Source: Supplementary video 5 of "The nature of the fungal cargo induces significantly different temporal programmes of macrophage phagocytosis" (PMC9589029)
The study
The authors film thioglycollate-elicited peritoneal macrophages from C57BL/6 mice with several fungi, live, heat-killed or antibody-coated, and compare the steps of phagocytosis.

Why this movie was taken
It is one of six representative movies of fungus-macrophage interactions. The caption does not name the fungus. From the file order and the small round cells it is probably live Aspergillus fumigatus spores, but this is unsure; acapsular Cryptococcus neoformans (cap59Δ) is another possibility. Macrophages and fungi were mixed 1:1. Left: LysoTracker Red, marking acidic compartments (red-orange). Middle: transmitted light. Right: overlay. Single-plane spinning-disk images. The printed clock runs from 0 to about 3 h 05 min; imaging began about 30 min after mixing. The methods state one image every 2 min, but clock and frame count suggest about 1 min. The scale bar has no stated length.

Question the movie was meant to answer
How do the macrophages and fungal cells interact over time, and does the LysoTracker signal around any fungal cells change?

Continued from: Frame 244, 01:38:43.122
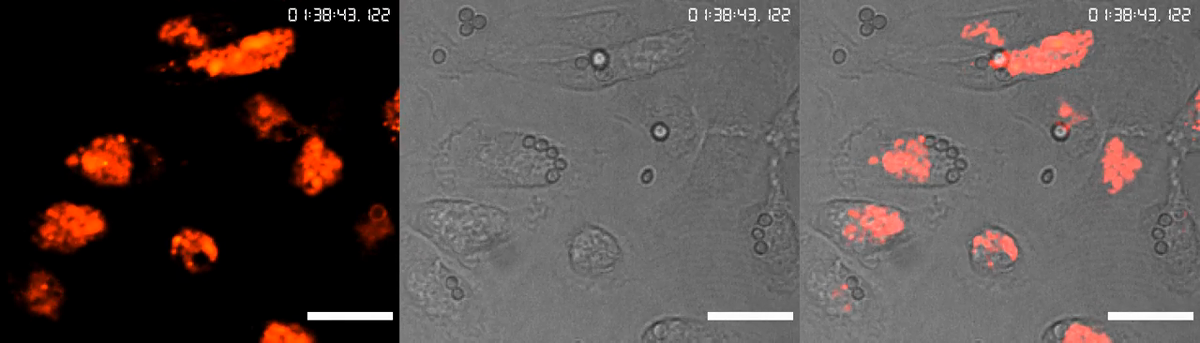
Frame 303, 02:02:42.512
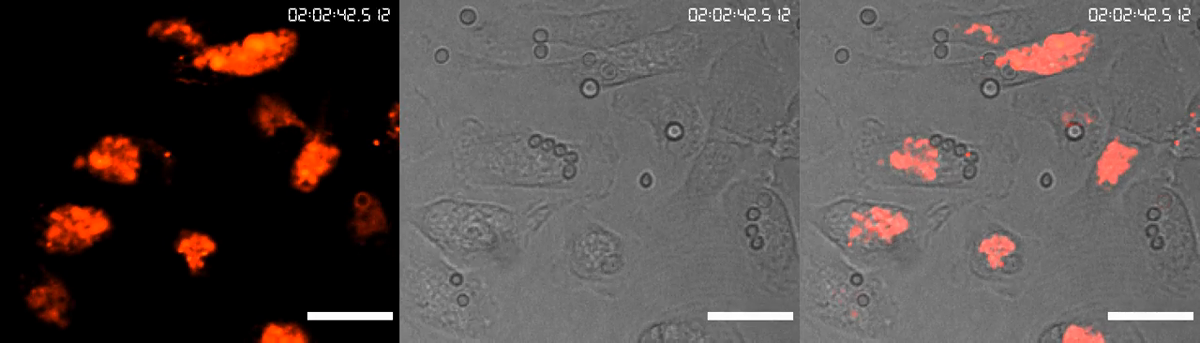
The far-right macrophage keeps its ring-shaped acidic compartment for the whole interval. The LysoTracker ring stays closed, and where transmitted light shows its contents, as at 106.5 and 114.5 minutes, a pale fungus fills it beside the three dark-rimmed ones. A fungus in a low-pH phagosome fits better than a vacuole. The companions show no closed ring.

The left-hand macrophage retains its five-fungus chain under a shifting lamella. Isolated LysoTracker-positive vesicles come and go beside it, most clearly at 106.5 and 122.5 minutes, and from about 110 minutes a dim band of LysoTracker signal follows the chain itself. No separate rings are resolved, so the band could be crowded vesicles, weakly acidic phagosomes or both.

Loose contacts keep changing. A pair leaves the upper-left trio by 104.5 minutes, pales out of focus and reaches the tip of the lysosomal arm above the spindle-shaped macrophage by 118.5. The refractile fungus on that macrophage slides off its body by 122.5, so it was probably only surface-bound, while two others stay at its lysosomal tip.

The small macrophage respreads by 102.5 minutes; its lysosomes gather compactly while the clear oval body beneath them persists.

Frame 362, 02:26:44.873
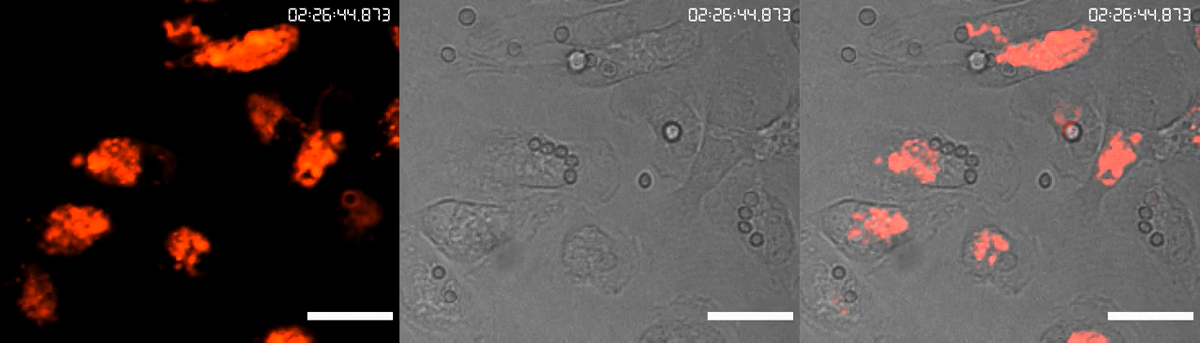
A second macrophage now shows a fungus in an acidic compartment. At the lysosomal tip of the spindle-shaped macrophage, a dim LysoTracker ring closes around the small dark-rimmed fungus by 128.5 minutes, is complete at 132.5, and is still seen at 136.5 and 140.5. This fungus has stayed at the tip since before 100 minutes, so the compartment probably acidified, or came into the plane, only now. Bright vesicles touch it again at 144.5.

The far-right macrophage keeps its brighter ring on the uppermost, pale fungus of a now distinct chain of four; both shift together through the end. Its companions lack closed rings, although the next fungus sits in a dark gap among the lysosomes at 132.5.

The left-hand macrophage keeps its five-fungus chain under a ruffling lamella, and the dim LysoTracker band along the chain persists, with vesicles moving through it. The lower-left pair shifts with its macrophage, supporting attachment.

The spindle-shaped macrophage's refractile fungus returns onto its body between 136.5 and 142.5 minutes, unringed. Of the pair beside the lysosomal arm, one stays fixed at the arm's tip while the other drifts off. The small macrophage spreads a folded skirt by about 134.5 minutes.

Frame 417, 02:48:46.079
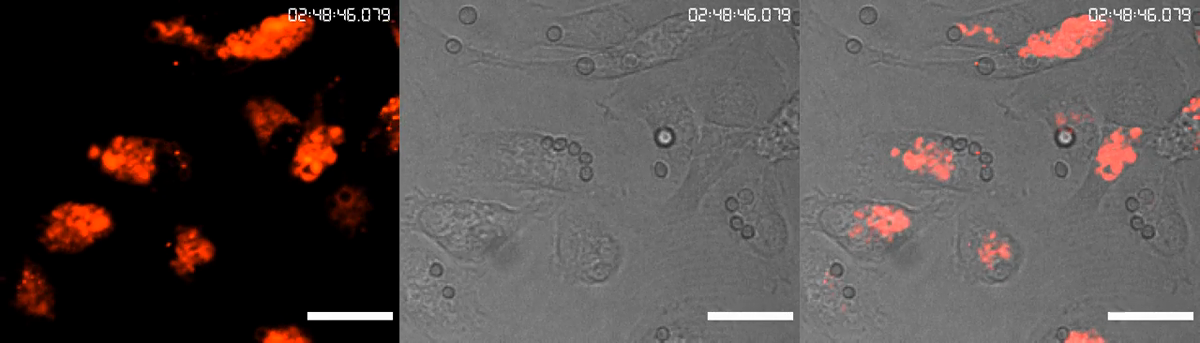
The left-hand macrophage now shows that its five fungi probably all sit in weakly acidic compartments. A LysoTracker loop matches the chain's end fungus at 152.5 minutes. At 166.5, when the focus shifts and all fungi look paler, the dim band along the chain resolves into five dark centres, one on each fungus, each edged by signal, weakest at the end fungus; most are still seen at 168.5. Free fungi show no signal at all, so this is not a lens effect. Cytoplasmic label excluded by the fungi could contribute.

Other macrophages show the same. The spindle-shaped one keeps its ring on the small fungus, clear at 152.5 to 160.5. In the lower-left one, a closed ring surrounds one of the pair at 152.5. A rim lies around the fungus at the edge of the lowest macrophage from about 164.5, and a faint one around the fungus at the tip of the lysosomal arm by 168.5. The far-right ring persists.

Beside the spindle-shaped macrophage's ringed fungus, the formerly refractile one is in focus by 148.5 minutes, large and unringed, with a LysoTracker-positive spot next to it. Another fungus drifts toward the still-refractile one after 166.5. No budding or hyphae are evident.

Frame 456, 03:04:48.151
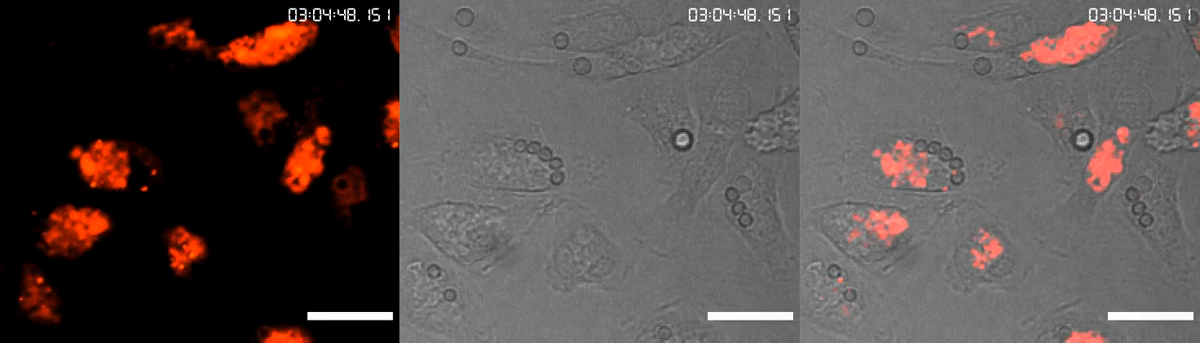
The movie ends with LysoTracker outlining fungi in several macrophages. The spindle-shaped one keeps its ring on the small fungus and from about 173 minutes shows a second around the paler fungus that settled onto it earlier. Rims also persist around the fungus at the lowest macrophage and the one at the tip of the lysosomal arm, now half embedded in lysosomes. The far-right ring blurs around 179 to 181 minutes, then is clear again, probably focal drift.

The left-hand macrophage backs away with all five fungi, its acidic mass moving the same way, mostly after 181 minutes. The rims along its chain fade to a vague band by 181 as the fungi return to dark-rimmed focus, so the plane, not the acid, may have changed. Bright puncta lie near the end fungus at 185.

The drifting fungus reaches the refractile one by 173 minutes and then appears only as a pale body beside or beneath it. In the last image a pale body and a matching hole lie within that macrophage's lysosomes, suggesting entry, on one image only. No fungus shows hyphae or obvious budding about 3.5 hours after mixing, but the free fungus at the upper left has swollen greatly, so it is not dormant.

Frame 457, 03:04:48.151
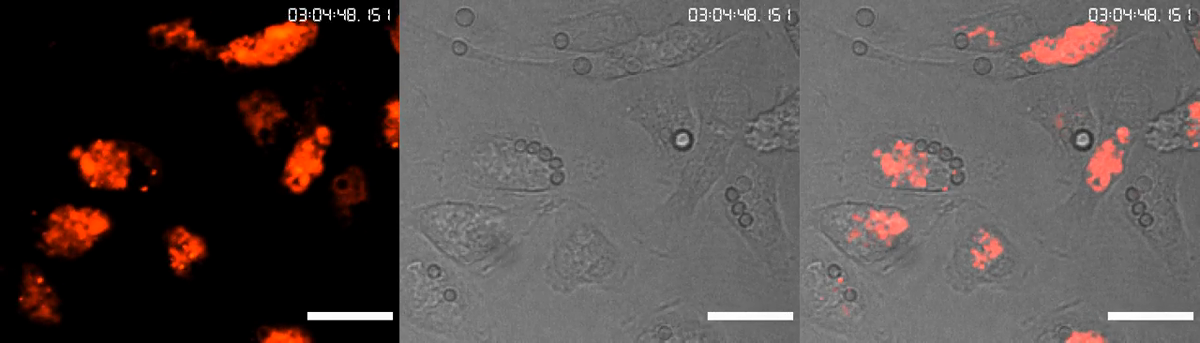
The system shows no further change: the clock has not advanced, and every macrophage, lysosome cluster and fungus is where it was. This is the same moment held, so it says nothing about whether uptake or acidification has stopped.

The held view lets the end state be read across cells. In the far-right macrophage the ringed fungus is paler and slightly larger than its three dark-rimmed companions. Having been followed since it arrived with them, it is a fungus rather than an empty vacuole; its paleness probably means it lies at the depth of the fluorescence plane. The dark centre inside the LysoTracker rim suits a solid particle that leaves only a thin acidic space. Dark-rimmed fungi may simply lie at another depth, so a missing ring around them is not proof that they are outside or unacidified.

The movie therefore supports lasting attachment, especially of the left-hand macrophage's five fungi, one firm acidic fungal phagosome at the far right, and dimmer candidates in at least three other macrophages.

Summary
Macrophages in this dish catch small round fungi on moving, probably actin-driven membrane, hold many of them, and line several with acidic membrane. In other work, wall-sugar receptors drive engulfment, then V-ATPase and lysosome fusion acidify the phagosome. At the start, about 30 minutes after mixing, LysoTracker fills dense lysosomal clusters and most fungi lie free. Through about 26 minutes macrophages probe and retreat while fungi mostly drift. By 34 minutes the left-hand macrophage carries one fungus, and by 46 minutes it has gathered four more, which it keeps to the end. A faint ring surrounds the member nearest its lysosomes from about 54 to 77 minutes, and dim rims outline all five around 167 minutes. The far-right macrophage meets three fungi at 52 minutes and has a closed ring around one by 60 minutes, which lasts, with brief obscured spells, to 185 minutes. Dimmer rims appear later in the spindle-shaped macrophage (one fungus from about 128 minutes, a second from 173), the lowest macrophage (about 164) and at the lysosomal arm (about 168). Other contacts form and break. Some free fungi swell, but no hyphae or obvious budding appear.

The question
The movie answers this for several cells. Interactions range from brief contact to lasting attachment, and LysoTracker signal does change around some fungi. The far-right ring (about 01:00 to 03:04:48) is firm: its fungus can be followed from arrival, and the ring forms six to eight minutes after contact. Rims in the spindle-shaped, lowest and left-hand macrophages match individual fungi but are dim, while free fungi show no signal. In Supplementary video 3, where budding yeasts are clearly packed inside macrophages, their rims are also far dimmer than the lysosomes, so dimness does not argue against a phagosome. Missing rings are weak evidence, because one plane samples each fungus at a different depth; without an outside-only label, the movie cannot say which unringed fungi are inside. It does not name the fungus, although swelling without buds fits live *Aspergillus* conidia better than a yeast.

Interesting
First, one fungus acidified within about eight minutes of contact, while its companions and most others showed weak or no rims for hours. In macrophage lines, only 10–15% of *A. fumigatus* conidia lay in LysoTracker-positive phagosomes after 3 hours [PMC3272006], and conidial melanin limits acidification [PMC3548413]. That could explain the spread, but depth could too. My confidence in the spread is moderate, in the cause low. Z-stacks, an outside-only stain, LAMP1 and a melanin-deficient strain would test it.

Second, a free fungus followed throughout widens smoothly about 1.6-fold, while the five held fungi widen only about 1.1-fold. Engulfment may restrain swelling, but germination is asynchronous, swelling starting after about 1 hour in some conidia and only after up to 10 in others [PMC7825634], and one free neighbour also widened little over 100 minutes. I am confident of the swelling, not of the restraint. Measuring many inside and outside fungi, with a macrophage-free control, would test it.

Third, the rims on the five held fungi resolve when the focus shifts at about 167 minutes and all fungi look paler. Uptake and acidification are therefore probably undercounted in single-plane movies. Repeating the count on z-stacks would test this.

